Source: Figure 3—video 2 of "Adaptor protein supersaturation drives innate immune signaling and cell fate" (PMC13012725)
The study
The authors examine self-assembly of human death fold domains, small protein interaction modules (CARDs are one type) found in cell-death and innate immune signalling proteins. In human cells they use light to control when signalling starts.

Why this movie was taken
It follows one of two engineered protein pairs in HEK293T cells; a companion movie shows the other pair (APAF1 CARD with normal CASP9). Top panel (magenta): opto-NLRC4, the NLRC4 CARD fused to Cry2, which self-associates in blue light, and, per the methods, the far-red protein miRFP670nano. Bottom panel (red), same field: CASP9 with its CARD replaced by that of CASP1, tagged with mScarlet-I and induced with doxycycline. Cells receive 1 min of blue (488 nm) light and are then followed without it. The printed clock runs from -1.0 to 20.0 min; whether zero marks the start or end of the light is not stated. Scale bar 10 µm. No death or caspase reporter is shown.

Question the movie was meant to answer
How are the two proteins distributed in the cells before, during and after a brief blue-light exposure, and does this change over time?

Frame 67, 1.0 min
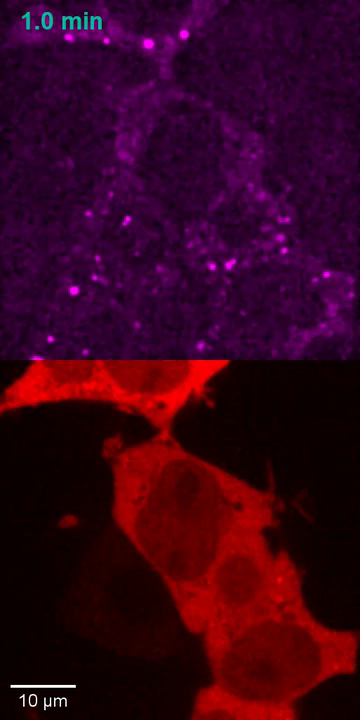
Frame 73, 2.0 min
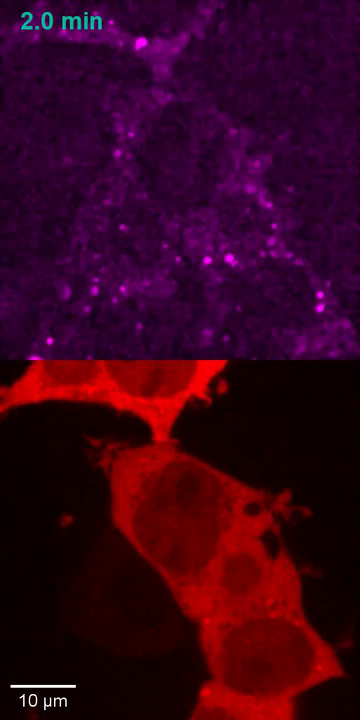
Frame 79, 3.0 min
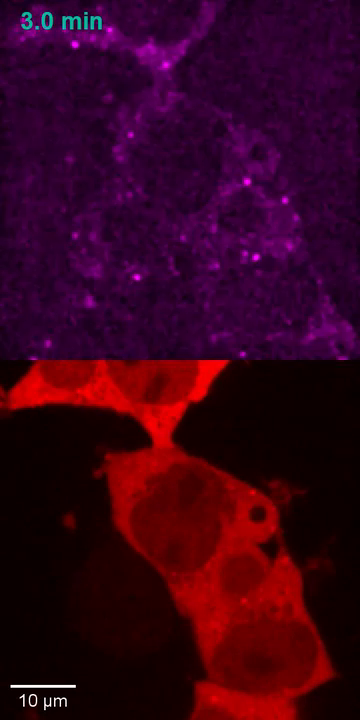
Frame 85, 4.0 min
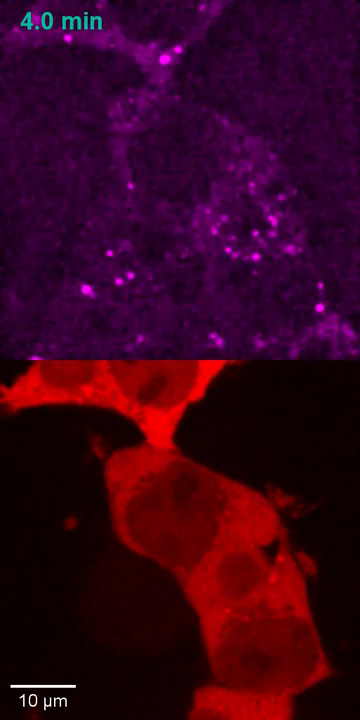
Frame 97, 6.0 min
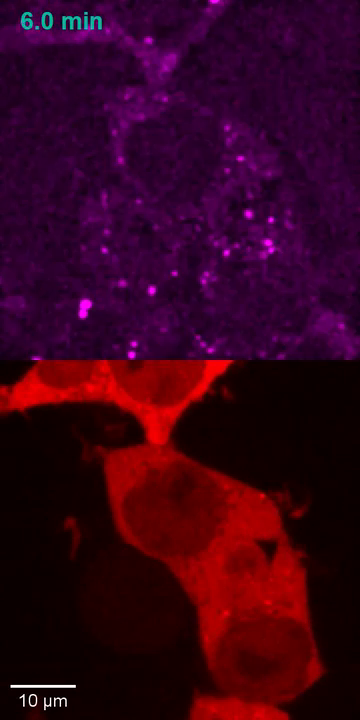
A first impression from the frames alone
CASP9 capture lags opto-NLRC4 clustering by minutes and rises after the light is off. Seen: opto-NLRC4 clusters are plentiful by 1.0 min, but strong compact CASP9 matches first recur at 7.0-8.0 min and are most widespread at 19.0 min. Inference: CASP9 recruitment may await a maturation step, such as NLRC4 CARDs reordering from a loose Cry2-held cluster into a true template for the CASP1 CARD. A simpler reading is that a small CASP9 share shows above the bright soluble pool only once clusters are large.

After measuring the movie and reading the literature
Caspase spots become visible minutes after trigger spots
After a one-minute flash of light the trigger protein clumps at once, while bright clumps of the caspase it should recruit become common only about 6 to 8 minutes later in this one field of cells; where the trigger clumps could be measured properly their caspase share did not change with time, so the delay may simply reflect clump growth.

The experiment makes seeds of the NLRC4 CARD with one minute of blue light and asks whether a caspase carrying the CASP1 CARD joins them. The reader saw seeds at once but bright caspase matches minutes later.

The decisive test, caspase per seed from birth, cannot be run on the largest clusters: their trigger signal is clipped in this single-plane video and they could not be followed singly. Where clusters are unclipped it speaks against a lag: caspase excess is 0.148 early (17 sightings) and 0.157 late (34), in a test able to see a 25% rise.

The appearance itself is real in this one field. Trigger spots more than double by 1 min and increase little afterwards, while the channels become correlated only from about 7 min. Bright caspase signal is on 7 of 27 large clusters at 0.6-5 min and 47 of 79 at 7-20 min, with a steady ring control. It is not bleed-through or movement between scans. In the one companion movie, APAF1/CASP9, the caspase clusters during the light without delay. The onset is not sharp: matches occur at 0.8-4 min and once before the light.

Is the delay a property of each cluster? Among clusters of similar displayed size the late means are higher (0.197 against 0.352, CI of difference 0.083-0.235) and frame shifts do not reproduce this, yet the counts are not significant (5/17 against 25/43, p=0.084; 6/24 against 23/50, p=0.13), and these are the clipped clusters. The late ones may just hold more trigger protein. A few very bright early clusters with almost no caspase (7 of 27 at <=0.1, against 4 of 79 late) keep a true delay possible. I favour growth above a bright soluble pool. Reordering of CARDs is untested.

The paper says these clusters form less rapidly and keep growing in the dark; its images show caspase puncta mainly at 20 min, and its cell-level plot shows both proteins rising together, without a caspase lag. The nearest work, by the same group, already has BCL10 following light-clustered CARD9 by minutes and growing in the dark, with CARD reorientation proposed. What is left is a new pair and an unproven per-cluster delay, to be decided by unclipped volumes with single clusters followed.

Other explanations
1. Real per-cluster delay (slow nucleation of CASP1 CARD, or CARD reordering inside a Cry2-held cluster), about 20%. For: bright early clusters without CASP9 (7/27), no lag in the companion pair, precedent in CARD9/BCL10. Against: flat CASP9 in unclipped clusters; matched-size counts not significant (p 0.08-0.13); no interface mutant or pulse-length series. Reordering and plain nucleation delay cannot be told apart here.
2. Mixed populations, about 10%: some early spots are vesicles, unproductive clusters or in an overlapping dim cell, later outnumbered. For: spots before light. Against: a strict mask inside bright cells keeps the clipped-class difference.
3. Focus or display artefact, about 5%. For: clipping and one plane. Against: stable red background and ring control.
4. Bleed-through: rejected.

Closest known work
Nearest: PMC9342958 (opened), same group and tool: CARD9CARD-miRFP670nano-Cry2clust with BCL10-mScarlet in HEK293T. CARD9 clusters peak about 5 min after a pulse, BCL10 puncta begin within 6 min; 'After a few frames, CARD9 clusters induce BCL10-mScarlet nucleation', which continues after the light. It also proposes that CARD-CC multimers reorient their CARDs to make a template. Same: target follows Cry2 CARD seeds by minutes and continues in the dark. Differs: CARD pair; its seeds dissolve. Left as new: only the pair NLRC4 CARD/CASP1 CARD, and a per-cluster lag that is not established here.
PMC13012725 (opened, source): ASC slightly behind AIM2-Cry2.
PMC10318405 (opened): ASC oligomers change structure at low potassium and recruit caspase-1 CARD better; no light seed or NLRC4.
PMC10055258 (opened): preprint of the source, same statements.
PMC10803261 (opened): NAIP/NLRC4 structure, no such timing in passages read.
PMC5482817 (not opened): CRY2clust tool.

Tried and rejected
Bleed-through, movement between channels, change in soluble CASP9 and repeated frames (one per time point used) do not explain the rise. Nearest-neighbour linking jumped between clusters and was discarded. Regression on time with size covariates was positive overall (0.028 per 10 min, CI 0.012-0.047) but not among unclipped clusters (0.010, CI -0.007 to 0.028). The bulk red-to-magenta ratio was 0.00088 at 0.6-1.0 min, 0.00072 at 2-4 min and 0.00110 at 17-20 min, but 0.00099-0.00105 before and early in the light, so it shows no simple monotonic rise. The prediction from the late size relation printed only in part and was not used.

